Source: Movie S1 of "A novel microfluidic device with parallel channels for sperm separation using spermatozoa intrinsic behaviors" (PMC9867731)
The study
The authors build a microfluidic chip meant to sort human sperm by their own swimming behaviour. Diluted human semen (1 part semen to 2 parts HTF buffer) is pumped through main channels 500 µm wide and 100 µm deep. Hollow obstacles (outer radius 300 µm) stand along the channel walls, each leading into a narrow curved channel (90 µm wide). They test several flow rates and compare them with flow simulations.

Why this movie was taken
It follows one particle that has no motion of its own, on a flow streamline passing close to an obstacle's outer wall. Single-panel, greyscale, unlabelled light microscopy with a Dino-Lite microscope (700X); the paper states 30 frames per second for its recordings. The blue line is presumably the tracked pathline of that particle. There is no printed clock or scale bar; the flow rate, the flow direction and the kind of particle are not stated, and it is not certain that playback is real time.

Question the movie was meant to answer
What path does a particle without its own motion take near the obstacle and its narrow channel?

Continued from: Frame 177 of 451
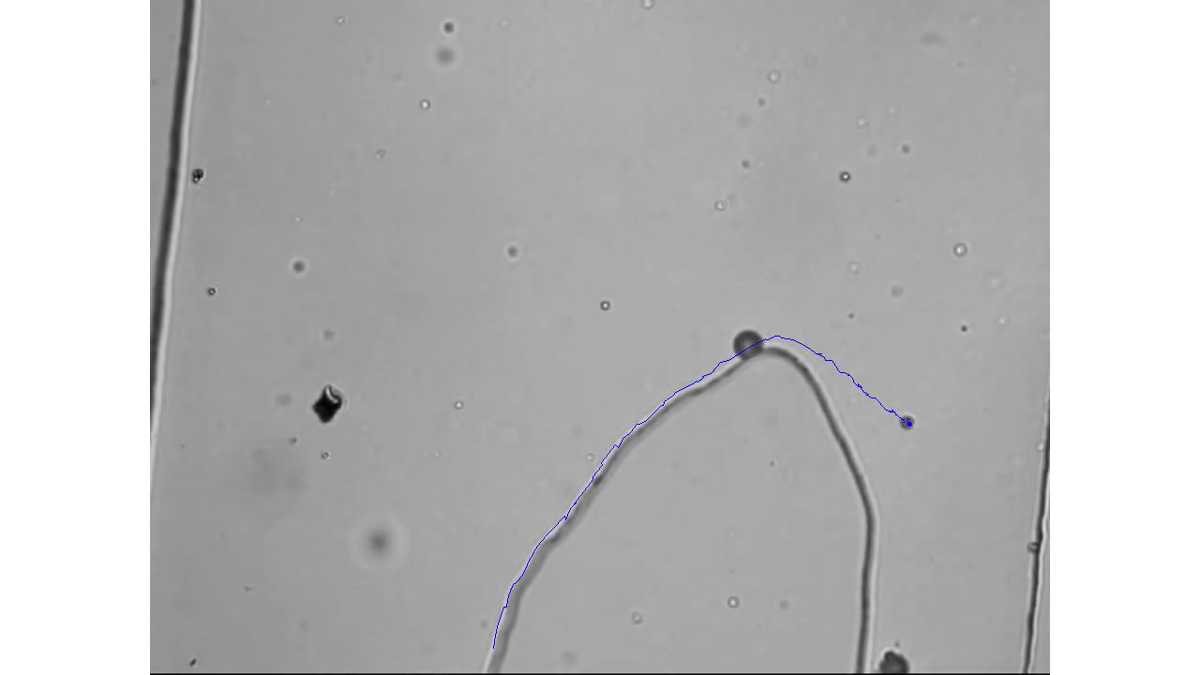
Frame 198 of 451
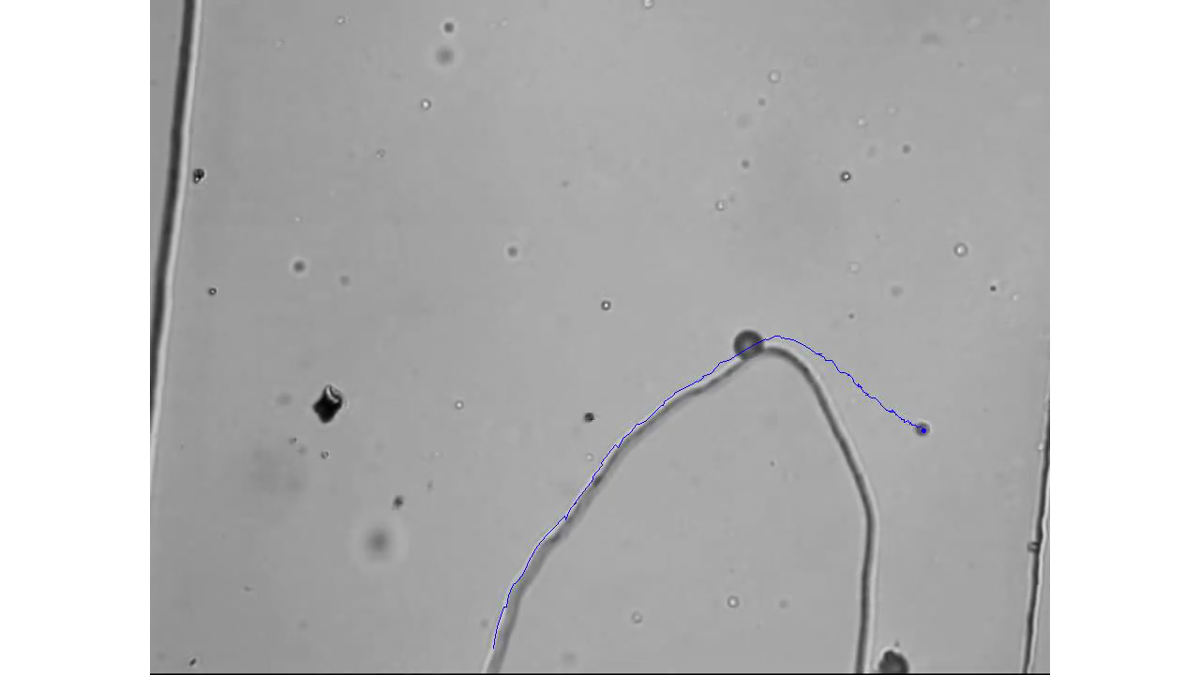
The flow still carries the tracked particle, but the fluid around it is getting weaker: it makes about 9 µm over this interval (same assumed scale), near 0.4 µm per frame, down from 0.6. Its companion holds about 1.3 µm per frame as it turns fully downstream, so the slowing is local to the particle and not a drop in the whole stream. Their separation grows to about 90 µm, as expected where fluid slows and splits near a stagnation region. Settling toward the floor could also slow the particle.

The particle now moves more across the gap mouth than into it and lies about 45 µm from the obstacle, near mid-mouth. It has not entered.

Several new bodies are swept in along the obstacle's flank. A dark one averages about 16 µm per frame as it approaches the tip, so the main stream still runs far faster than the shelter.

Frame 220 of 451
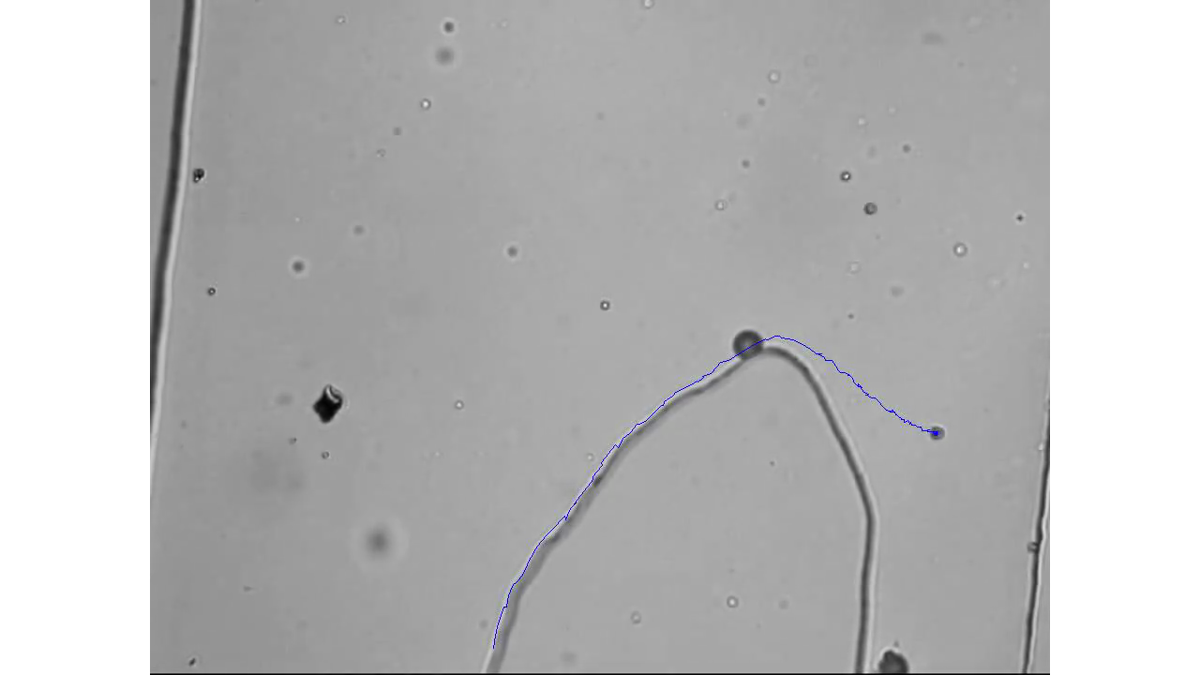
The shelter's flow still carries the tracked particle slowly across the mouth of the narrow channel, with little inward pull. It advances about 8 µm (same assumed scale), mostly sideways, holding near 0.4 µm per frame, so the slowing has levelled off and it has probably not stuck. It now lies about 50 µm from the obstacle wall, roughly mid-mouth, and its flattening path suggests it is nearing the deepest part of its arc.

The companion shows where such an arc can lead: it speeds up from about 1.3 to 1.9 µm per frame heading downstream, and their separation reaches about 130 µm. Passive return to the main stream needs only fluid drag.

A dark body passing just outside the tip slows from about 16 to 5 µm per frame and slants toward the gap side, yet keeps moving downstream. Another, nearer mid-channel, settles near 17 µm per frame and leaves. The expanding stream therefore loses most speed beside the shelter. The tracked particle has neither entered nor turned back.

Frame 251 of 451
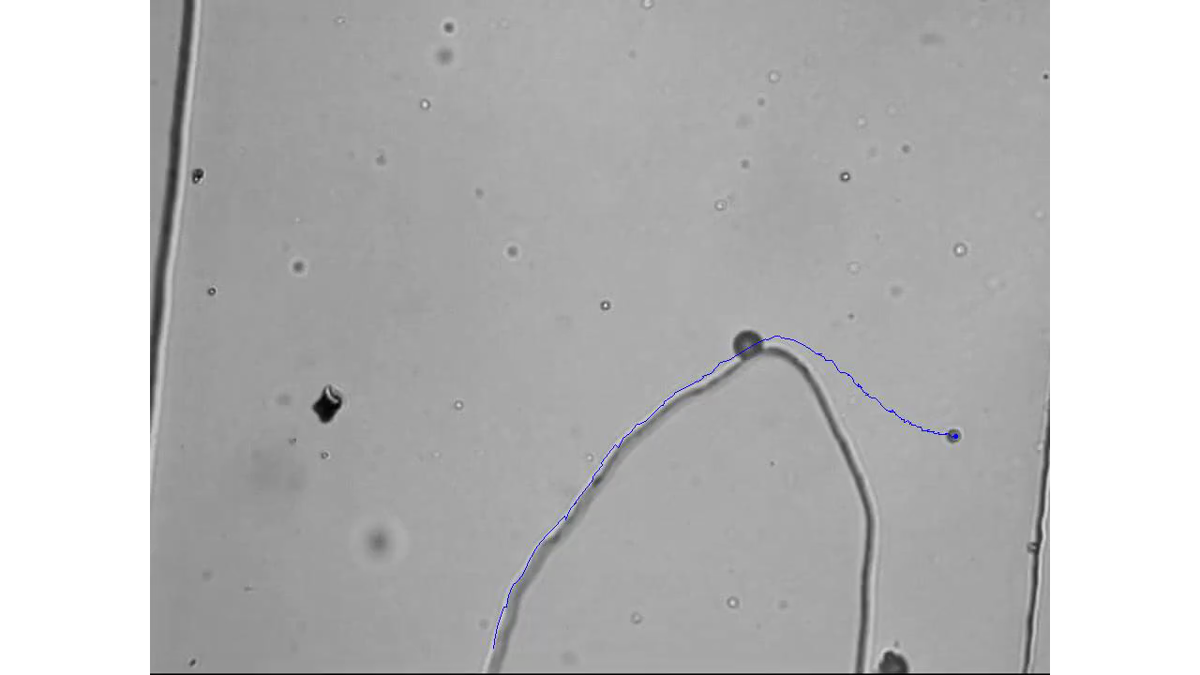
The tracked particle has reached the flat bottom of its arc: the fluid now carries it across the mouth of the narrow channel with almost no motion inward. It advances about 10 µm (same assumed scale), near 0.3 µm per frame, but only 1–2 µm of that is toward the narrow channel. It is now about 58 µm from the obstacle wall, slightly past mid-mouth. Such a path fits a slow, open-ended curve of fluid that dips into the mouth and is probably drawn back out by the main stream. If so, even weak swimming could carry a sperm across this region, whereas a passive body has no means of leaving its streamline.

The companion, ahead on a neighbouring path, speeds up from about 1.9 to 2.6 µm per frame and reaches the edge of view, now about 205 µm away. The dark body holds 4–5 µm per frame, straightens downstream and leaves, so its earlier slant reflected the stream spreading past the tip. The tracked particle has not yet turned downstream itself.

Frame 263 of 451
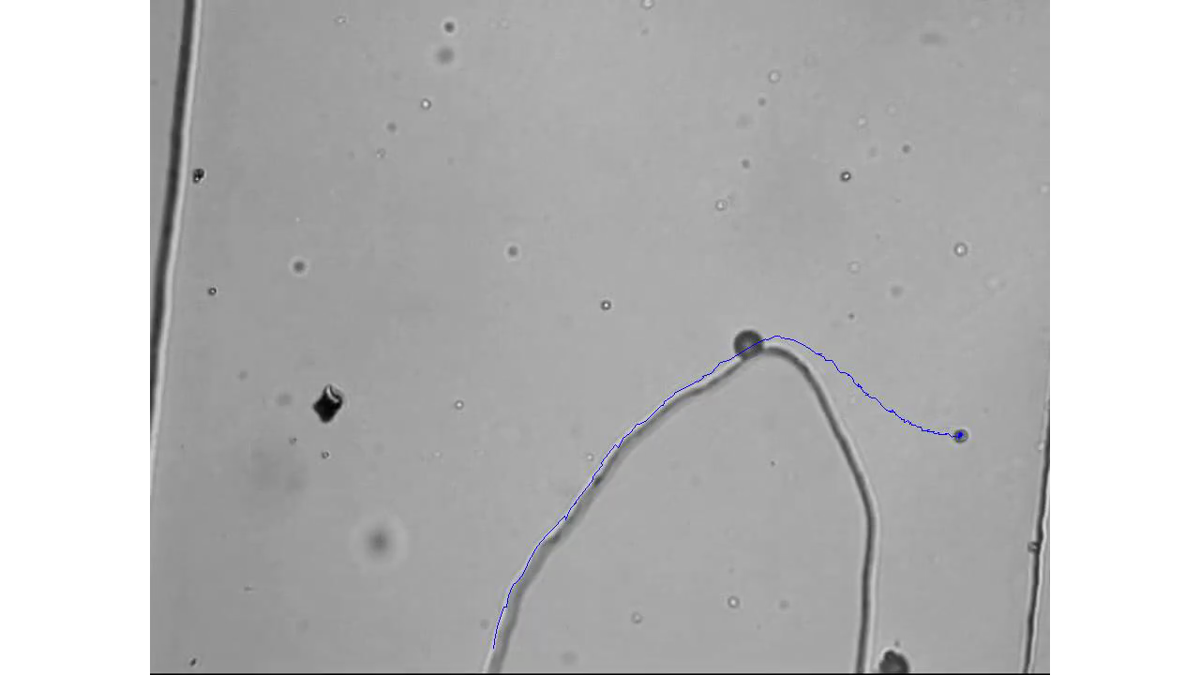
The tracked particle is now being carried straight across the mouth of the narrow channel, with no measurable inward motion left. It advances about 3–4 µm (same assumed scale), still near 0.3 µm per frame, and now lies just over 60 µm from the obstacle wall. This supports the flat bottom of an arc, but the turn back downstream has not yet been seen. At real time the particle creeps at about 9 µm/s, still too far and too steadily for Brownian motion, so weak flow rather than adhesion or swimming probably sets its pace.

The main stream is still running, so the stagnation remains local. One body crosses it at about 12 µm per frame, another nearer the far wall makes roughly 9, and an out-of-focus one drifts at only 1.5, probably close to floor or roof. All head downstream. In such quiet fluid even a sluggish sperm could probably choose its own course.

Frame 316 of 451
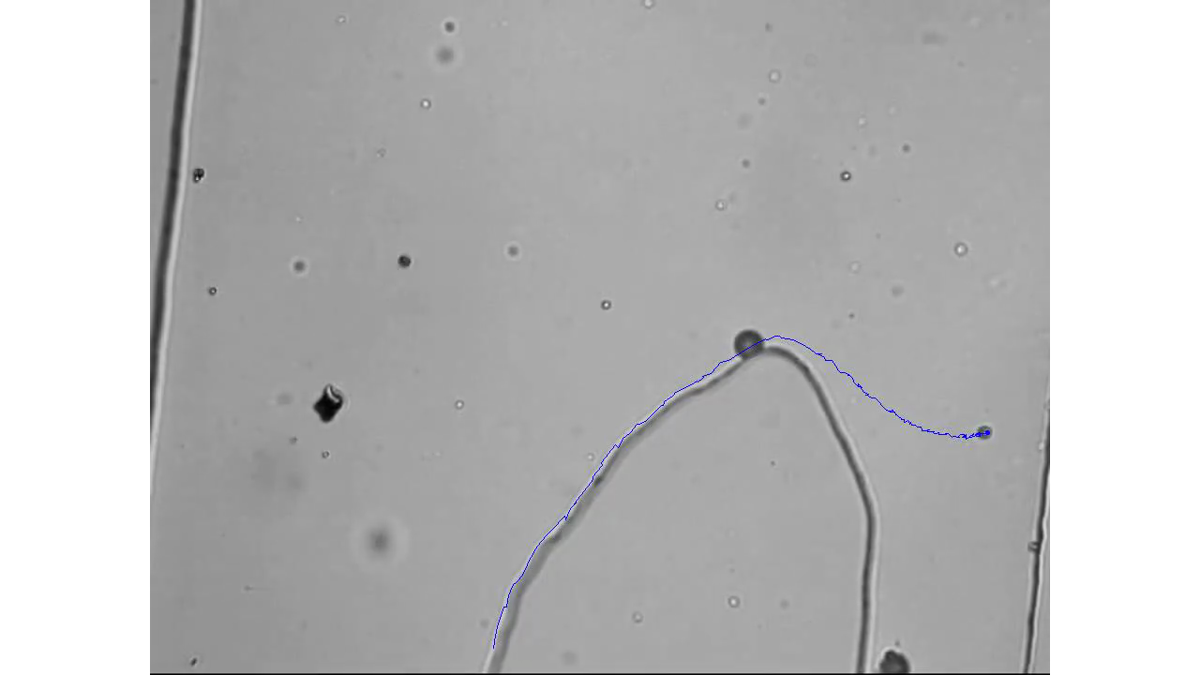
The fluid at the mouth of the narrow channel has begun to bring the tracked particle out of the bottom of its arc. It advances about 14 µm (same assumed scale), still near 0.3 µm per frame, and the trace now passes a shallow minimum: the particle first levels off, then comes back 2–3 µm toward the main stream. This supports the earlier guess of an open-ended curve that dips into the mouth and is drawn out again, although the rise is small and a full return has not been seen.

The particle has crossed most of the mouth, about 74 µm from the obstacle and 36 µm from the opposite wall. No-slip drag there probably helps keep it slow. Meanwhile, a dark body in the main stream travels downstream at about 18 µm per frame, some 70 times faster, so the pump is still driving flow. The particle needs no propulsion to turn: the streamline beneath it probably bends, and it follows.

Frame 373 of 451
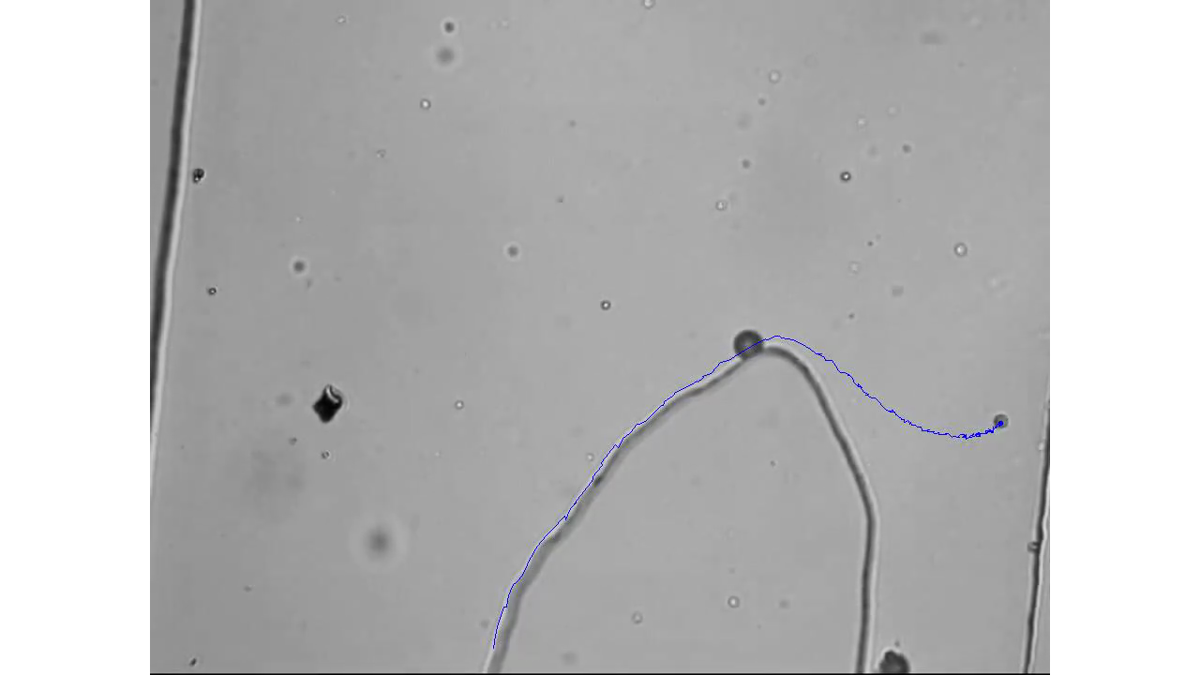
The fluid is now clearly drawing the tracked particle out of the mouth of the narrow channel. It advances about 11 µm (same assumed scale), with about 6 µm of that toward the main stream. It has risen roughly 9 µm above the bottom of its arc, so the turn is no longer marginal and the dip-and-return streamline is well supported.

The particle has not sped up as its companion did after turning. It slows to about 0.2 µm per frame while closing to about 27 µm from the opposite wall, where no-slip drag probably holds the fluid back. A dark body still crosses the main stream at about 14 µm per frame, so the slowing is local. At real time the particle moves near 6 µm/s, a pace a weak swimmer could match, so the smooth arc, echoing its companion's, argues for passive transport better than speed does. It remains in quiet fluid and has not rejoined the fast stream.

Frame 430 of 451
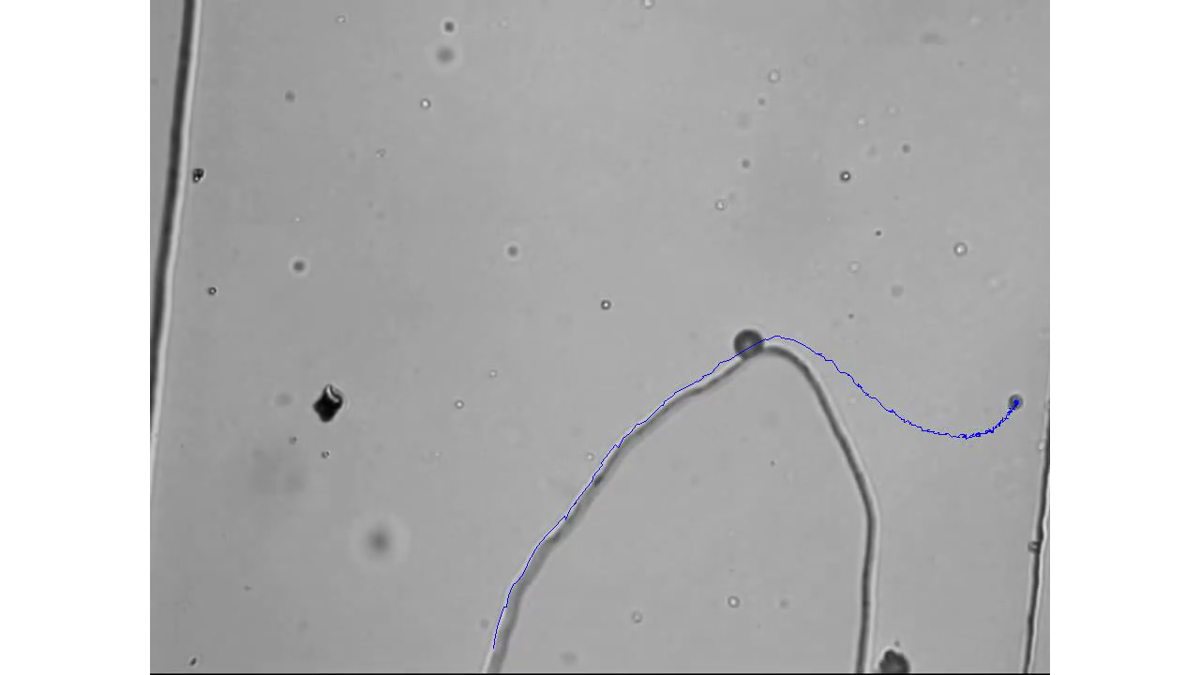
The fluid is now carrying the tracked particle mostly out of the narrow channel's mouth and back toward the main stream. The particle advances about 14 µm (same assumed scale), with about 11 µm of that outward, so it sits roughly 20 µm above the bottom of its arc. Its heading steepens as it closes to about 20 µm from the opposite wall, as expected of a streamline, which must turn along a wall it cannot cross. It holds near 0.2 µm per frame, about 7 µm/s at real time, although it is closer to the wall. Rising drag from the main stream probably offsets the wall's retarding effect.

A small dark body swept past the outside of the tip halts abruptly about 90 µm beyond it, then creeps only 3–4 µm over the rest of the interval. Other bodies are still carried through the main stream, so the pump is running and this one has probably caught on the floor or roof. The tracked particle's steady glide shows no such arrest.

The particle looks round and about 8 µm across with no visible tail, which suits a small round cell or debris better than a sperm head. It has not entered the narrow channel, nor yet rejoined the fast stream.

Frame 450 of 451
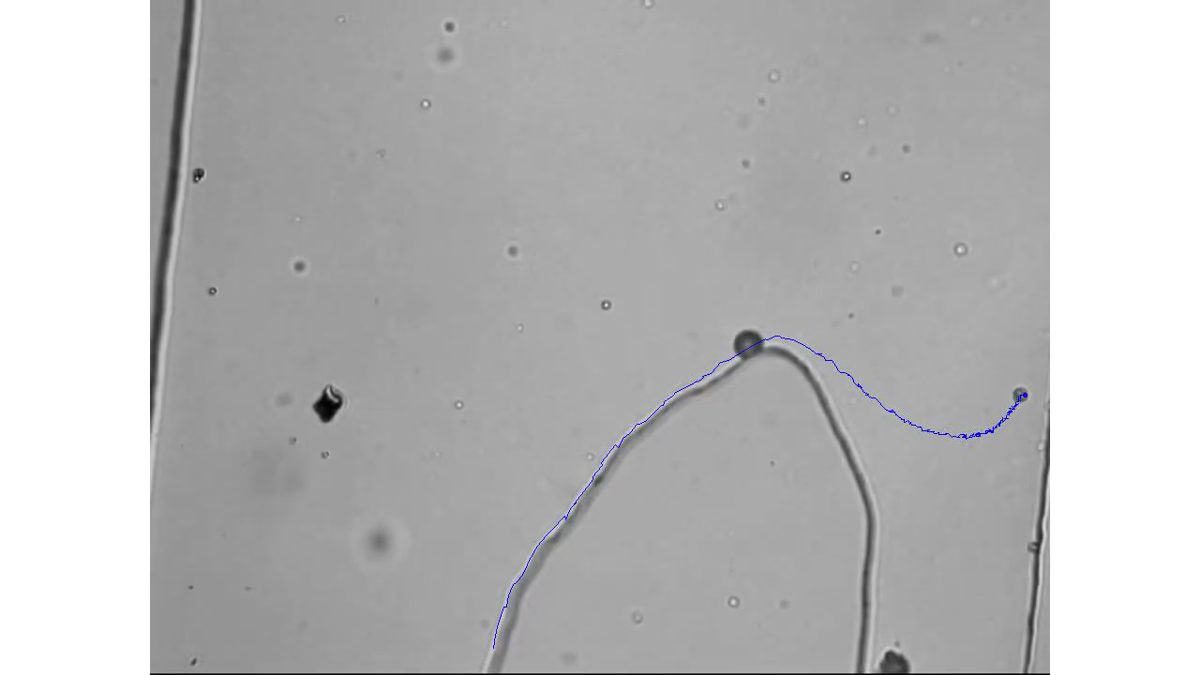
The flow keeps drawing the tracked particle out of the narrow channel's mouth, and the recording ends with it never having entered. It advances about 5–6 µm (same assumed scale), mostly outward, reaching roughly 25 µm above the bottom of its arc and about 16 µm from the opposite wall. Its speed, near 0.3 µm per frame, is at most slightly higher than before, so it has neither stuck nor rejoined the fast stream.

The main stream still runs: a speck beside the far wall of the channel drifts downstream at about 2.7 µm per frame, while other bodies appear and vanish. The small body caught beyond the tip stays in place, so it is probably adherent.

For this particle, then, the path is to follow the obstacle's wall, round the tip, dip into the mouth and curve back out. Passive transport along a streamline is sufficient to explain it. Motile sperm could probably leave such a path in the quiet mouth and turn upstream, which would be the basis for sorting, but no swimmer is identifiable here and one particle cannot establish how selective the channel is.

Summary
The pump drives a sparse suspension past an obstacle, and anything without propulsion follows its streamline. Times assume 30 frames per second; distances assume a 500 µm wide main channel. By about 2 s (frame 58), the tracked particle follows the obstacle's outer wall at roughly 160 µm/s. It slows as the channel widens and passes the anchored sphere at about 3 s (frames 91–97), then rounds the tip by 3.5 s. Behind the tip the flow weakens: the particle falls to about 50 µm/s by 4 s and 9 µm/s by 9 s, while bodies in the main stream still move many times faster. It crosses the narrow channel's mouth, reaches the bottom of a shallow arc at about 9–10 s and is drawn back outward. At 15 s it is about 25 µm above that bottom, near the opposite wall. The stream's geometry sets the path, and sheltered fluid sets the slow pace. The mouth opens downstream, so entry needs a turn against the stream; motile sperm could probably steer there, but none was identified.

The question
The particle follows the obstacle's outer wall, rounds the tip, dips into the mouth of the narrow channel and curves back toward the main stream without passing down that channel. Frames 58–91 show the wall-following, 97–177 the rounding and descent, 251–263 the flat bottom of the arc, and 316–450 the return. A companion that skirted the tip about 8 µm farther out took a shallower arc and left downstream. The movie answers clearly for this particle's path within the recording, but only partly for passive particles in general: the return is unfinished, its lack of propulsion is inferred from its path, and flow rate is unknown.

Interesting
First, two bodies only about 8 µm apart at the tip had very different residence times: the companion neared the edge of view by frame 251, while the tracked particle was still in the mouth at frame 450. Slow fluid may hold dead cells beside the entrance, where settling or jostling could carry some in. The divergence is clear; contamination is a guess. Tracking many killed sperm at several flow rates and depths would test it.

Second, material catches on the chip. The sphere at the tip and a dark clump on the obstacle's wall inside the narrow channel stayed put throughout, and two moving bodies halted: a slow drifter by frame 58 and a small body beyond the tip at frame 376. They may be adherent cells, debris or, for the sphere, a bubble, and could disturb flow or obstruct sperm. The arrests are visible, their cause and identities are not; DNA and leukocyte stains, with and without surface passivation, would help.

Third, no swimmer was identifiable. In the paper's second movie, at similar magnification, crowded sperm show elongated heads and some tails, and heads advance into the narrow channel against the direction of the main stream. Here bodies are far scarcer and none shows a tail or moves clearly upstream, so motile sperm are probably few or absent, though out-of-focus ones could be missed. Imaging with flow stopped would reveal them.

